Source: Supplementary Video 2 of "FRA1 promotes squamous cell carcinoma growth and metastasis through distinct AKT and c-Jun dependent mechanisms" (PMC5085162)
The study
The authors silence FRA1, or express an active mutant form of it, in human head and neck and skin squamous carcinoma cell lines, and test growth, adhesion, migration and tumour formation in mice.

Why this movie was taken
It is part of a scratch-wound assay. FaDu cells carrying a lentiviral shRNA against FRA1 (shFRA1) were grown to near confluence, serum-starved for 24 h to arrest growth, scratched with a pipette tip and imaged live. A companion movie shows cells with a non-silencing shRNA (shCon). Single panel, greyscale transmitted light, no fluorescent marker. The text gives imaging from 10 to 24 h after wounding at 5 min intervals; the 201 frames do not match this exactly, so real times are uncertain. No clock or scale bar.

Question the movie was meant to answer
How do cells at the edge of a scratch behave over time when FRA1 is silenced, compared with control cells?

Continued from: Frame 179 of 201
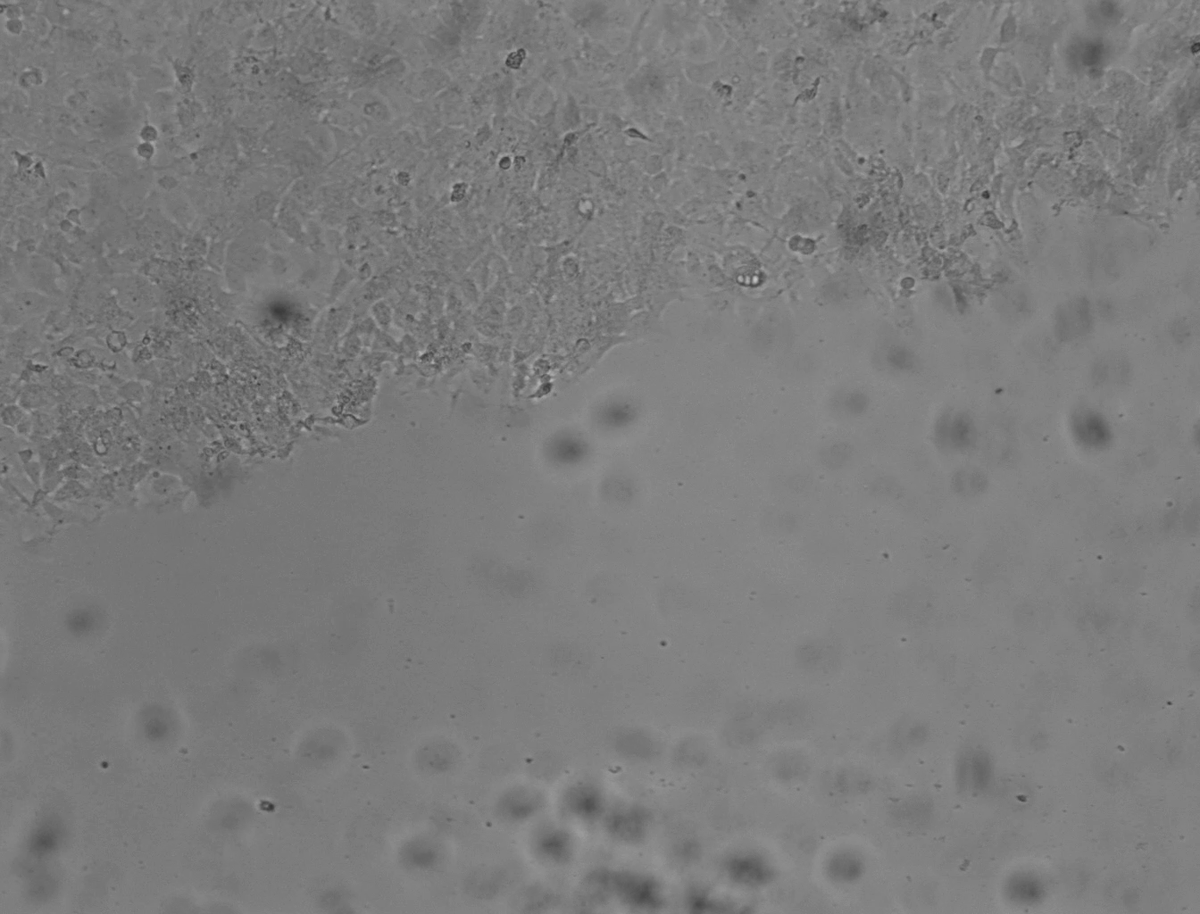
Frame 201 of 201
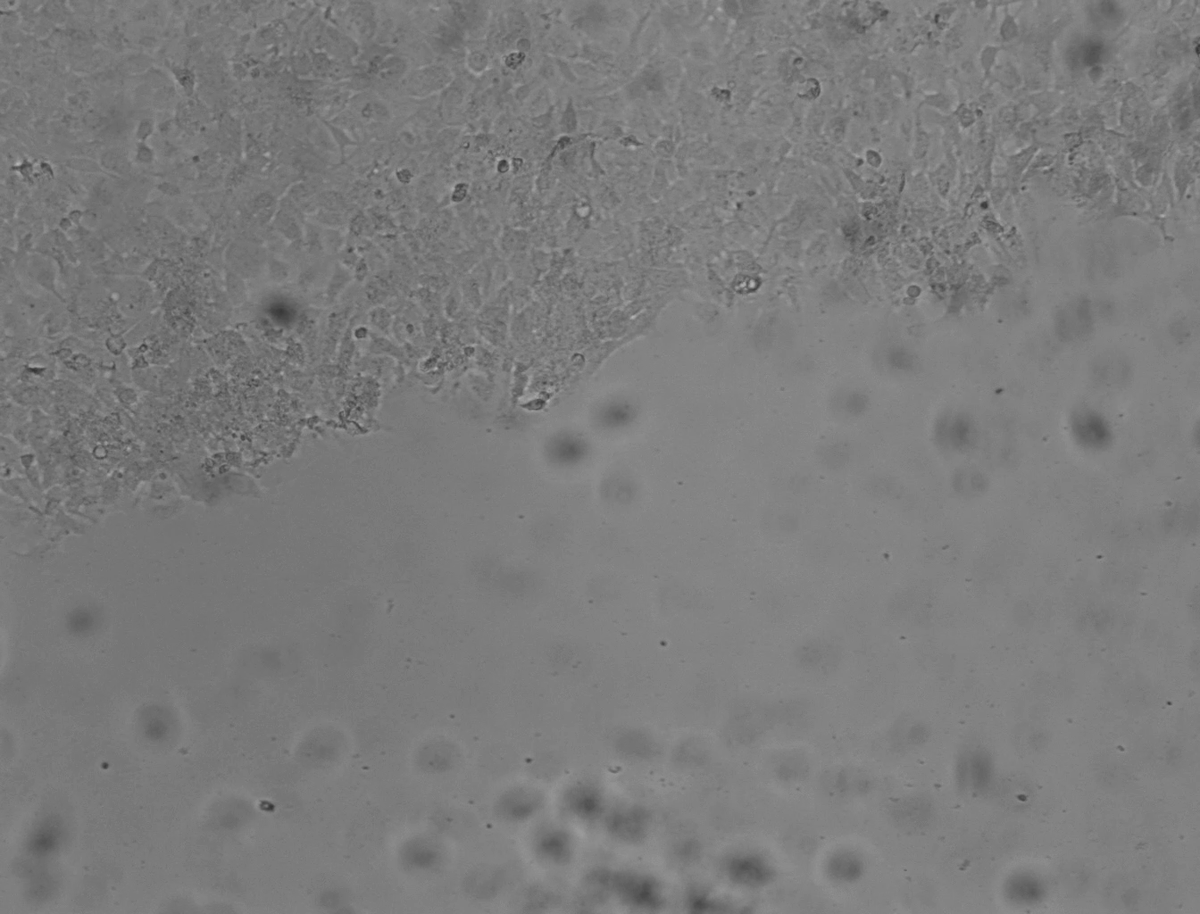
The daughters of the recent divisions are re-spreading and rejoining the sheet, which keeps creeping forward. Beside the far cluster, the newborn pair separates by frame 183, flattens over the next frames and is barely distinct by 194, nominally little more than an hour after splitting. One pair well behind the front still looks rounded at 190 and only turns paler and angular by 201, whereas two other pairs nearby are already faint by about 185, so crowding alone doesn't explain the delay. One more cell, far behind the middle of the front, divides between frames 190 and 191. Elsewhere, a tapered cell behind the near lobe condenses into a small, dense, dark body around 186 to 190 and yields no daughters, which suggests death.

At the margin, the near end extends a thin, pointed lamella, the mid-front lobe gains a fraction of a cell and its flank stays taut and smooth, consistent with protrusion balanced by actomyosin tension. The vacuole-bearing edge cell stays near the front. The advance has slowed to about a third of its early pace, although the moving band now reaches deeper into the sheet than at the start.

The movie ends with the sheet joined and most of the wound open. Slow, cohesive advance is what it shows; blaming FRA1 loss still needs the companion movie.

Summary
FaDu carcinoma cells move into the wound as a joined sheet. Edge cells extend thin lamellae, the packed band behind spreads, and junctions apparently keep the front together. By frame 201 (nominally 16–17 h at 5 min per frame) the margin has advanced by about five rounded-cell diameters on average, yet most of the visible wound stays open. Advance slows to about a third of its early pace. At first only the marginal few rows move; the moving band then deepens to roughly ten rounded-cell diameters while the sheet farther back stays nearly still. Local leaders appear by frame 29 and merge into a broader front by frame 52. Around frames 84–90 a spread edge cell contracts into a compact body. From about frame 120, lobes and smooth arches develop, probably protrusion balanced by actomyosin tension. At least 17 cells divide despite starvation, from frames 2–3 to 190–191, one of them into three or four bodies. A few others bleb or condense and probably die.

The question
The movie shows how this margin behaves: edge cells protrude, sometimes lead locally, but remain joined and advance slowly; none breaks away into the gap. Frames 1, 77 and 201 show the net movement. The steps from 92 to 98 show only that progress is too small to resolve over minutes. The companion movie answers the comparison in part. By frame 167 its margin has advanced roughly 4–5 times as far as this one at the same frame, without slowing as early, and many of its cells become elongated with long leading processes. That fits this file being shFRA1 and the companion the control, and fits other work linking FRA1 to carcinoma motility (PMC8946526). It is still one field per condition, file identity rests on order, equal intervals and magnification are assumed, and FRA1 is not measured, so the cause is supported but not proven here. The covered area grows by over 40%, more than 17 divisions in a sheet of probably a few hundred cells would supply, so spreading and migration account for most of it.

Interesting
1. Starvation arrest is leaky, with divisions from the first frames and five two-way divisions between 154 and 179. An edge cell gave up its lamella at frame 127 and divided at 136, so mitosis may briefly interrupt leading. EdU labelling, a cell-cycle reporter, and wounds with and without mitomycin C would test both ideas.

2. Some divisions fail or go wrong. A smooth sphere formed at frames 101–103 and blebbed at 117, which looks like apoptosis, perhaps after a stalled mitosis; confidence in death is high, in its cause low. Another cell cleaved into three or four bodies at 171 and re-spread, probably a multipolar mitosis, as reported in head and neck tumour lines (PMC2376110). Histone-H2B, centrosome and caspase-3/7 reporters, with and without serum, would separate these.

3. Movement recruits cells from the edge backward. In other wounded sheets, waves of acceleration and stretching travel back from the front (PMC4109844); here recruitment is slow and stays shallow. Whether weak pulling by leaders or strong adhesion limits it is open. Nuclear tracking by row in both conditions would test this, and laser cuts across the taut arches would test for tension.

